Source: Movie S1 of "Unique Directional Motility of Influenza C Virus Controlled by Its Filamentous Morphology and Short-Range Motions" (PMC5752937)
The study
The authors film single, unlabelled influenza C virus particles on glass coated with bovine mucin, a sialoglycoprotein that acts as the viral receptor, to test whether and how particles move when the receptors are fixed in place. The virus has one spike protein, HEF, with a receptor-binding (HA) domain and a receptor-cleaving esterase (ES) domain.

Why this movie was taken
It tests the role of the HA domain. An antibody (J14) against the receptor-binding domain of HEF of strain Ann Arbor/1/50 is added during filming; a white circle at upper left marks the addition. The strain is presumably Ann Arbor/1/50, but the caption does not say so. Imaging is surface reflection interference contrast microscopy: no dye, one greyscale panel, particles at the glass appear dark. Rodlike objects are filamentous viruses; spherical viruses are also seen in such preparations. Images were taken every 1 s (about 304 frames, so probably about 5 min); playback is 50× speed. Black scale bar, lower right, 1 µm. No printed clock.

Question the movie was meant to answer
How do the particles on the surface behave before and after the antibody is added, and does anything change?

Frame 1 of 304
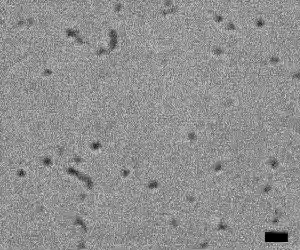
Influenza C virions are attached to a mucin layer by many weak bonds between their HEF spikes and the mucin's sialic acids. From other work, HEF's HA domain binds 9-O-acetylated sialic acid, while its ES domain removes the acetyl group and so destroys the receptor. Each bond is short-lived, but the many along a virion together hold it down. Because this mucin is fixed to glass, a virion cannot drift with its receptors; to travel, it must break bonds on one side and form new ones on another. Receptor cleavage could bias that exchange toward uncleaved mucin, giving a motor-free way to roll or crawl.

J14 should block new HA-domain binding. If motion needs continual rebinding, virions may stall, or detach once too few bonds remain; a bivalent antibody might also cross-link spikes.

No addition mark is present yet, so this is the untreated state. Compact particles, probably spherical virions blurred by diffraction, lie scattered among a few filaments over 1 µm long. Some filaments are bent, and their uneven darkness suggests that parts sit closer to the glass than others, though two touching particles could look similar. One frame shows attachment near the surface, but not whether virions are moving.

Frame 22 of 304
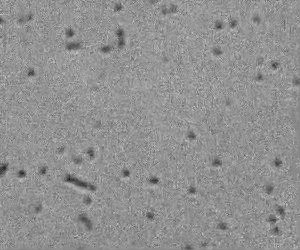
Before any antibody has been added, many virions are already travelling while staying attached, so their HEF bonds to the fixed mucin must be turning over. One compact virion creeps about 0.7 µm in 21 s along a curved path, while others move a few tenths of a micron in different directions. Several neighbours stay put, which argues against flow or stage drift. The immobile ones may hold more bonds, or may have cleaved too little receptor to release their grip.

The longest filament straightens and shifts partly sideways, probably as bonds release unevenly along its length and re-form ahead. Near the top, part of a bent object briefly turns brighter than background and returns dark in a new place, suggesting that it lifted and rebound. The hooked filament now shows a gap, favouring the earlier alternative of two particles, though a raised middle segment could look similar. Binding and cleavage could bias this motion, but directed travel is not yet separable from random bond exchange.

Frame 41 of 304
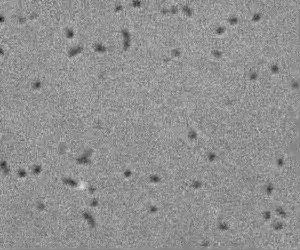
Still without antibody, the virions keep exchanging bonds with the mucin, and the longest filament shows this exchange within a single particle. Its middle fades and then turns brighter than background within about 6 s, while both ends stay dark. Its HEF spikes have probably let go in the centre, so the filament arches off the glass but remains held at each end; a break is possible, but would not by itself explain the bright signal. A nearby compact virion briefly loses its dark contrast, then regains it and shifts sideways, so partial release can be followed by rebinding.

Another compact virion, at left in the upper half, traces a wide arc, travelling first one way and then turning back, while several neighbours barely move. Such individual paths again rule out simple flow, and the turn shows no fixed heading, though cleavage could still favour fresh receptor. Two dark particles also appear near the top within about 3 s, probably landing from solution.

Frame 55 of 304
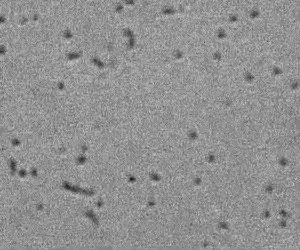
Still without antibody, the longest filament's middle repeatedly lets go of the mucin and rebinds. Its bright centre fades as dark contact spreads from one end, nearly joining the two ends by frame 50. The centre is bright again at 52 and 53, and by 54, one second later, the filament is dark along its whole length. This favours the arching explanation over a break: HEF bonds at the ends probably hold the virion while thermal bending brings the middle back to the receptors.

Other virions move at uneven rates. The compact one that turned back earlier creeps at first, then covers most of its path in the last 7 s, holding one heading. A short filament near the top shifts sideways and rotates within about 3 s, as if a few critical bonds gave way together. Sustained runs fit a cleavage bias, though random exchange can also produce them. Another compact virion appears at the lower left and stays put, probably freshly landed.

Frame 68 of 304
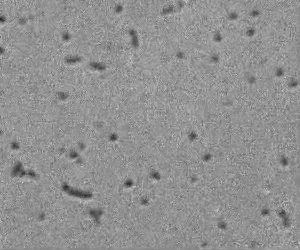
Still without antibody, single virions pass through bound, partly released and re-bound states within seconds. Between frames 64 and 66, the darkest compact virion above the longest filament fades just as an equally dark one appears farther off than that filament is long. It may have lost nearly all its HEF bonds, hopped through solution and rebound; a fresh landing is also possible, since another virion settles near the top at about the same time. The fading spot then resolves into two, so several virions may have shared it.

At lower right, a compact virion turns from dark to brighter than background and stays there, probably lifted but still tethered. Nearby, two dark spots join into a bent rod, as if a filament's raised middle had rebound, though two virions could have met. The longest filament bows slightly but stays dark throughout, so its middle is now held more stably. Another compact virion creeps steadily, then partly reverses, again showing no fixed heading.

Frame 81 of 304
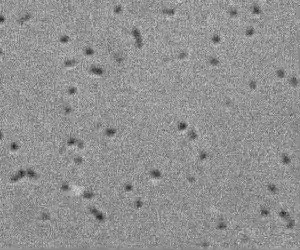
Still without antibody, patches of contact along the longest filament again behave independently. It stays dark until about frame 70, then its middle fades by frame 72. By frame 81 the middle is bright and the contact at one end has shrunk to a small spot, so HEF bonds are probably releasing outward from the arch. My suggestion that its middle was now held more stably was premature.

The lower-right virion that had turned bright is replaced by a dark one at nearly the same place by frame 81. Rebinding of a tethered virion fits best, though a fresh landing is possible.

Three further dark particles appear between frames 72 and 77 and persist, probably landing from solution, so receptors remain available. Beside one of them, an already bound virion creeps away steadily, whereas the darkest member of the nearby cluster shifts mostly within 3 s. The bent filaments beside and below the longest one also refold, consistent with uneven bond exchange.

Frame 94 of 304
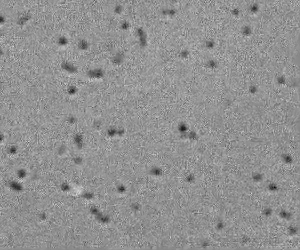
Still without antibody, virions are losing and regaining their hold on the mucin while the surface stays populated. One compact virion in the upper left loses contrast around frame 90, and a dark virion appears a short distance away by frame 92, probably the same one released and rebound. Another, below the central pair, fades after frame 87 and does not return, so its bonds probably fell below the number needed to hold it, though it may only have lifted. A new dark virion settles at lower right by frame 83.

The bent filament at lower left folds, then its outer arm loses contact, leaving a rod and a separate spot; a raised segment may still join them. A short rod farther up swings upright between frames 87 and 90, as if pivoting on a few remaining bonds.

The longest filament stays arched on both ends, so the outward release I inferred did not continue.

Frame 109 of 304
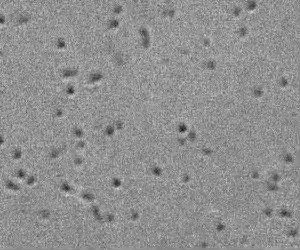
Still with no addition mark, the virions keep remaking their contacts with the mucin, and steady crawling now coexists with complete loss of hold. Near the top, one compact virion glides along an almost straight path toward a neighbour that stays put. Another, below the upper left cluster, covers most of its path between frames 99 and 104, then slows, as expected if forward steps wait on a few limiting HEF bonds.

The arched filament's bright middle largely subsides between frames 97 and 101 as dark contact extends inward from one end, so the arch is probably settling and rebinding. The bent filament just below it folds further, and its middle thins until its outer arm looks almost separate.

One upper left virion disappears by frame 97 and probably detached, while two right of centre fade more gradually. New particles settle by frames 97, 99 and 104 and persist, so landing still balances loss. This mix of gliding, release and capture is the baseline for judging J14.

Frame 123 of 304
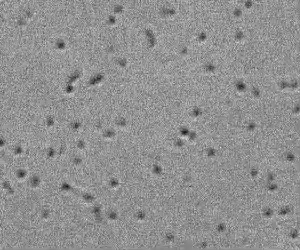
With no addition mark yet, virions are still crawling, and capture now outpaces loss. At least five compact virions appear and persist, arriving by frames 114, 116, 121 and 123, while few clearly vanish, so landing no longer just balances release. Plenty of sialic acid receptor evidently remains accessible despite HEF's esterase.

The filament near the top drifts gradually sideways across its own long axis, tilting only slightly. That fits rolling, with bonds breaking along one flank and forming along the other, though sideways steps without rotation would look the same. The filament at upper left instead pales by frame 121 and swings toward the compact virion below it by frame 123, probably pivoting on a few surviving bonds.

A compact virion below it creeps fairly steadily, while the darker of a central-left pair pales between frames 118 and 121, probably partly released. The arched filament's bright middle gives way to a thin dark link, supporting one continuous virion settling back onto the mucin.

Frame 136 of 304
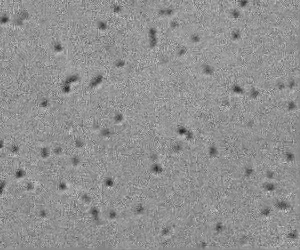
With no addition mark yet, HEF bonds are still turning over, and loss now roughly matches capture. One virion left of centre pales by frame 132, darkens at 134 and is gone by 136, as if it partly released, rebound briefly and then lost its remaining bonds. Another, above the central cluster, vanishes between frames 132 and 134, and a third to its right fades more gradually. Meanwhile three particles appear by about frame 127 and persist, probably landings.

A compact virion left of centre creeps at first, then travels steadily toward the bent filament above it. Another near the top glides away from its neighbour, mostly after frame 127. Several quieter virions share a slight opposite shift to the upright filament near the top, so stage drift cannot explain that filament's continued sideways motion.

The longest filament's thin link persists until frame 129, then gives way to a bright patch by 134, so its settling was again temporary.

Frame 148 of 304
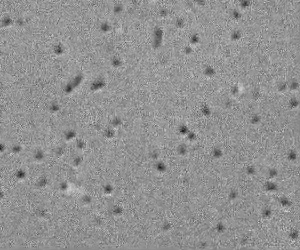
HEF bonds are still turning over with no addition mark yet, and whole filaments now differ sharply in how firmly the mucin holds them. The filament just below the longest one pales through frames 144 and 146, and by 148 only a faint trace remains, so it probably dropped below the bonds needed to hold it, or lifted out of contact. The longest filament stays arched, its bright middle present from frame 138 between one dark end and a paler one. In contrast, the hooked filament at upper left unbends into a dark straight rod by 146 to 148, as expected if its arms swung round on remaining bonds and rebound.

Compact virions show that losing contact is often not final. Two that appear by 138, and a third that darkens from about 140, lie within 0.1 to 0.4 µm of virions lost between 132 and 136, so rebinding of those virions fits better than fresh landings. Another, right of the hooked filament, vanishes by 142 and reappears nearby at 146. The dark virion at right turns partly bright abruptly at 146. One virion settles at an unoccupied site in the lower right by 146, so receptors remain available.

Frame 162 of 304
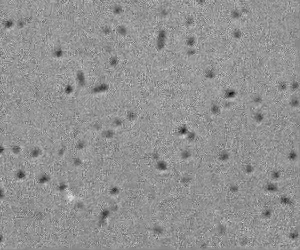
With no addition mark yet, the virions are still crawling and changing their grip, and filament contacts again prove short-lived. The upper left filament's straight rod loses its middle by frame 153, leaving a dark spot beside an arm that has swung upright by 155. Its rebinding did not last, or two abutting virions have parted. The longest filament stays arched until about frame 157, then its bright middle shrinks abruptly, probably partly settling.

A short rod appears below it by frame 150 and turns slowly more upright, probably a landing or recapture of a released filament. At right, the partly bright virion is dark again by 153, as rebinding would produce.

Two virions below the upper left filament vanish by 153, while one appears farther off by 155, a possible hop. Right of centre, one virion creeps steadily, whereas another moves mostly between frames 150 and 153, so bond turnover remains uneven.

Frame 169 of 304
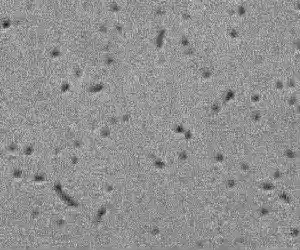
HEF bonds re-form along the longest filament within about 2 s, completing the settling suggested earlier. Its raised, bright middle is gone by frame 163, when dark contact extends from the upper end; by 164 contact reaches the other end, and it stays dark through 169. This spread fits zippering, with bound spikes bringing their neighbours within reach of the mucin, and supports one continuous virion rather than two. Earlier settlings reversed, so this hold need not last.

Other virions still lose and gain contact without an addition mark. The upright arm at upper left pales after frame 167, leaving a faint spot, while a pale virion right of centre darkens by 169. Two faint particles below the longest filament appear by 164 and 167, probably landings. A compact virion at far left creeps steadily toward its neighbour. Most particles also shift together, by about 0.13 µm over frames 168 and 169, which is stage movement rather than crawling.

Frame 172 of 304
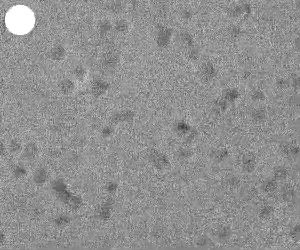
J14 now reaches the chamber, with the addition mark on from frame 171, but the virions show no response yet. At 171 nearly every one still sits where it was at 169, including the longest filament, dark along its whole length, so the HEF bonds formed before addition are still holding. At 172 all of them pale and broaden together, though their arrangement persists. This is most likely focus lost as liquid was added, so it cannot be read as mass release.

An early lack of effect is plausible: antibody must mix and diffuse to the surface, then find HA domains that are free or become free as bonds turn over. Existing bonds might therefore outlast its arrival.

A bright patch appears beside the faint upper left spot by 170, before the mark, and persists. It may be the paled filament arm, lifted but still tethered, and so is not attributable to J14.

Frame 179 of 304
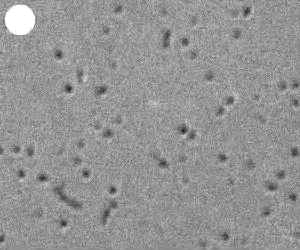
J14 has been present for about 8 s, and most virions are still held by their HEF bonds. As focus returns by frames 177 to 179, dark particles reappear where they were before addition, confirming that the paling was optical rather than mass release. The long filament at lower left stays in contact along its whole length.

Binding has not stopped either: a compact virion appears just above that filament at frame 175, darkens and stays, probably a landing. Its HA domains may not yet be blocked, or enough may remain free. The bright patch at upper left shrinks as its neighbour becomes a short upright rod, consistent with a tethered arm rebinding.

Release also continues. Left of centre, three neighbouring compact virions merge into an apparent filament while defocused; as focus returns by 177, one stays dark, one is paler and the outermost is gone. A compact virion near the top disappears at 179. Similar losses preceded J14, so these cannot yet be credited to it. Crawling is hard to judge because refocusing and a small common shift blur individual paths.

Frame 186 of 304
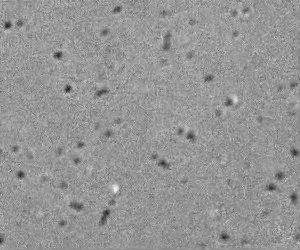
Virions are now losing their HEF bonds faster than they replace them, the first change that plausibly reflects J14, 10 to 15 s after addition. At least seven compact virions vanish or fade to traces within 7 s: some pale stepwise, while one near the top and one at the right edge are gone by frame 183, and another right of centre by 186. No clear landing offsets this; the pair at upper left was merely uncovered when the mark went off.

The longest filament is dark throughout until frame 181, but by 183 only its lower part and a faint spot at the other end remain. The upright upper left rod disappears by 185. A compact virion beside the lower filament turns bright abruptly at 181 and stays so, probably lifted but tethered.

J14 probably occupies HA domains as bonds open, preventing rebinding. Neighbours remain sharp, which excludes defocus, and the staggered losses fit uneven bond reserves, though added liquid could also pull off weakly held virions. Most survivors barely shift, so release, not crawling, dominates.

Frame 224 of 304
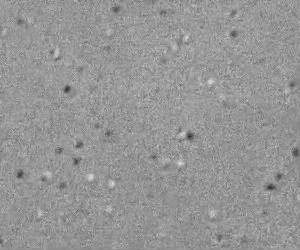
J14 appears to be stripping virions of replaceable HEF bonds: release continues, while those still held have almost stopped crawling. The lower filament lets go between frames 186 and 188, leaving one dark spot, and the longest filament's remaining dark part follows between 192 and 194. The filament near the top turns bright by 192 and later fades to patches, so even many spikes cannot hold a virion if opened bonds fail to rebind. The central rod keeps its grip until about 215 and loses most of it by 218. This staggering suggests that virions outlast the antibody for as long as their existing bonds do.

About half the dark particles present at 186 remain by 224, and they typically move only 0.03 µm in 20 s, against 0.12 µm before addition. Selective loss explains much of this, since virions that crawled before J14 tend to leave first and most survivors were already static. Even so, a few that had crawled at 12 to 21 nm/s slow to 2 to 6 nm/s while still bound, consistent with travel needing new HA bonds. Several lasting bright spots probably mark lifted, tethered virions, though background correction can leave similar ghosts. One virion at upper right fades and darkens again by 211.

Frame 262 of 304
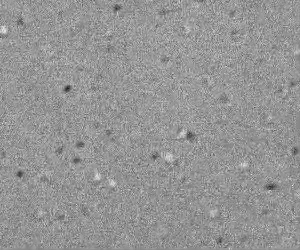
The virions that J14 left behind sit almost locked in place, and loss continues more slowly, as expected once weakly held particles have gone. Over 38 s most remaining compact virions, including the lower-left cluster and the dark member of the central pair, move about 0.02 µm in any 20 s, no more than tracking error would give. Most of these same virions were equally still just before J14, so their stillness now says little about whether crawling needs fresh HA-domain binding. They may hold unusually many long-lived bonds, have a less active esterase, or stick nonspecifically to the glass.

Loss takes two forms. The smaller neighbour of the dark virion at lower right is gone between frames 243 and 249, while one at upper right pales gradually, probably losing bonds stepwise. No strong, lasting dark contact replaces them.

Loose association persists: a virion at the left edge is dark by 230 but bright again by 256, and a bright spot appears at right by 243 and stays. Its sudden arrival favours a loosely tethered virion over a background ghost.

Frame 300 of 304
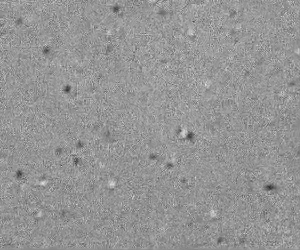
About two minutes after J14 arrived, the remaining virions are still locked in place and net loss has almost stopped. The dark virion of the central pair, the lower-left cluster and the dark one at lower right have not measurably moved in 38 s. These particular virions hardly moved in the minute before addition either, so what has changed is that the crawling virions around them are gone. The holdouts may therefore be firmly stuck particles that J14 never needed to stop.

Release is rarer but continues: the virion at the right edge holds until frame 275, then gives way to a bright spot by 281. Two long-lasting bright spots vanish, one by 281 and another by 287, as expected if weakly tethered virions finally left, although fading background ghosts could look similar.

J14's block may be incomplete. Compact dark contacts appear by 294 just below the bright spot under the central pair and at upper left, and both persist at 300. They are probably tethered virions rebinding or late landings, perhaps through unoccupied HA domains.

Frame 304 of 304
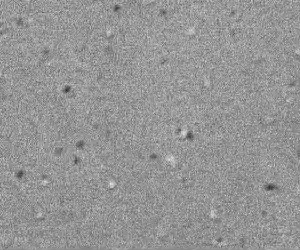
Contacts made this late after J14 do not hold, as expected if opened HEF bonds can seldom be replaced. The virion that had regained dark contact below the central pair holds through frame 301, pales at 302 and is replaced by a bright spot by 303 to 304, so it probably lifted again but stayed tethered. A dark virion at upper left also fades stepwise to a trace by 303. J14 may leave enough free HA domains for brief capture, but too few to build a lasting hold.

The firm holdouts, including the central pair's dark member and the lower-left and lower-right virions, still do not move, as before addition. Across the movie, crawling with continual capture and release gives way, after J14, to staggered loss that spares mainly virions that were already static. This supports HA-domain rebinding sustaining attachment; its role in travel rests on the few crawling virions that slowed before they let go. In the companion recording with an antibody to the esterase domain, virions slowed but were not stripped from the surface, so antibody addition alone does not explain the loss here.

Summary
Influenza C virions hold the fixed mucin through many short-lived HEF bonds, so they can travel only by opening some and forming others. Before J14 (0 to about 170 s), mobile virions typically crept at about 10 nm/s, paused and sometimes turned back, while some neighbours stayed put. Filaments pivoted, shifted sideways and repeatedly arched off and rebound. Virions landed, left and rebound close by, and the number in contact rose from about 40 to 60. The receptor-cleaving esterase could bias such travel, but this movie does not test it.

J14 was added at about 170 s (frame 171). A brief defocus followed, and most virions were still bound at 178 s. From about 180 to 185 s, release outpaced capture. Losses were staggered, as expected if antibody blocks rebinding rather than breaking existing bonds. The longest filament had lost contact by about 195 s, and fewer than half the virions remained at 225 s, almost motionless. Loss then slowed, and late contacts were brief.

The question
Before J14, many virions crawl, change grip, land and leave (frames 1 to 170). After it, they first hold (172 to 179), then detach over tens of seconds (181 to 224), leaving few, almost motionless particles (262 to 304). J14's epitope lies beside HEF's receptor-binding site (PMC6116000), so staggered net loss fits HA-domain rebinding sustaining attachment. Typical displacement in 20 s falls from 0.12 to 0.03 µm or less, but much of that is selection: virions that lasted beyond 224 had moved at about 2 nm/s before addition, those lost by 190 at about 10 nm/s. More direct evidence that the block slows crawling comes from a few mobile virions that slowed several-fold before release. In the companion movie, an antibody to the esterase domain causes the same brief defocus and slows virions, yet the number in contact keeps rising. Addition alone therefore does not strip them, although an antibody that does not bind HEF would be a cleaner control.

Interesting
1. Mobile and static virions differ in fate: the faster a virion moved just before J14, the sooner it tended to leave (rank correlation −0.6, about 60 virions). Survivors may carry more bonds, less active esterase or nonspecific attachments; some had crawled earlier and stopped well before J14. The pattern is clear, its cause a guess. Repeat on mucin stripped of receptors.

2. Filaments grip in independent patches. The longest arched with both ends held, then regained full contact in about 2 s near frame 164, suggesting that bound spikes help neighbours rebind. I am fairly confident in the arching, less so in zippering. Fluorescent membrane with simultaneous interference imaging would separate arching from breakage and map contact.

3. Some compact virions turn back or alternate pauses with runs. In influenza A, filaments with cleaving enzyme concentrated at one pole step steadily away from it (PMC6516830); compact virions with only one spike protein may lack such a bias, or may cross incompletely cleaved mucin. The reversals are clear but few. Compare path persistence with and without an esterase inhibitor, while labelling the remaining 9-O-acetylated receptors.

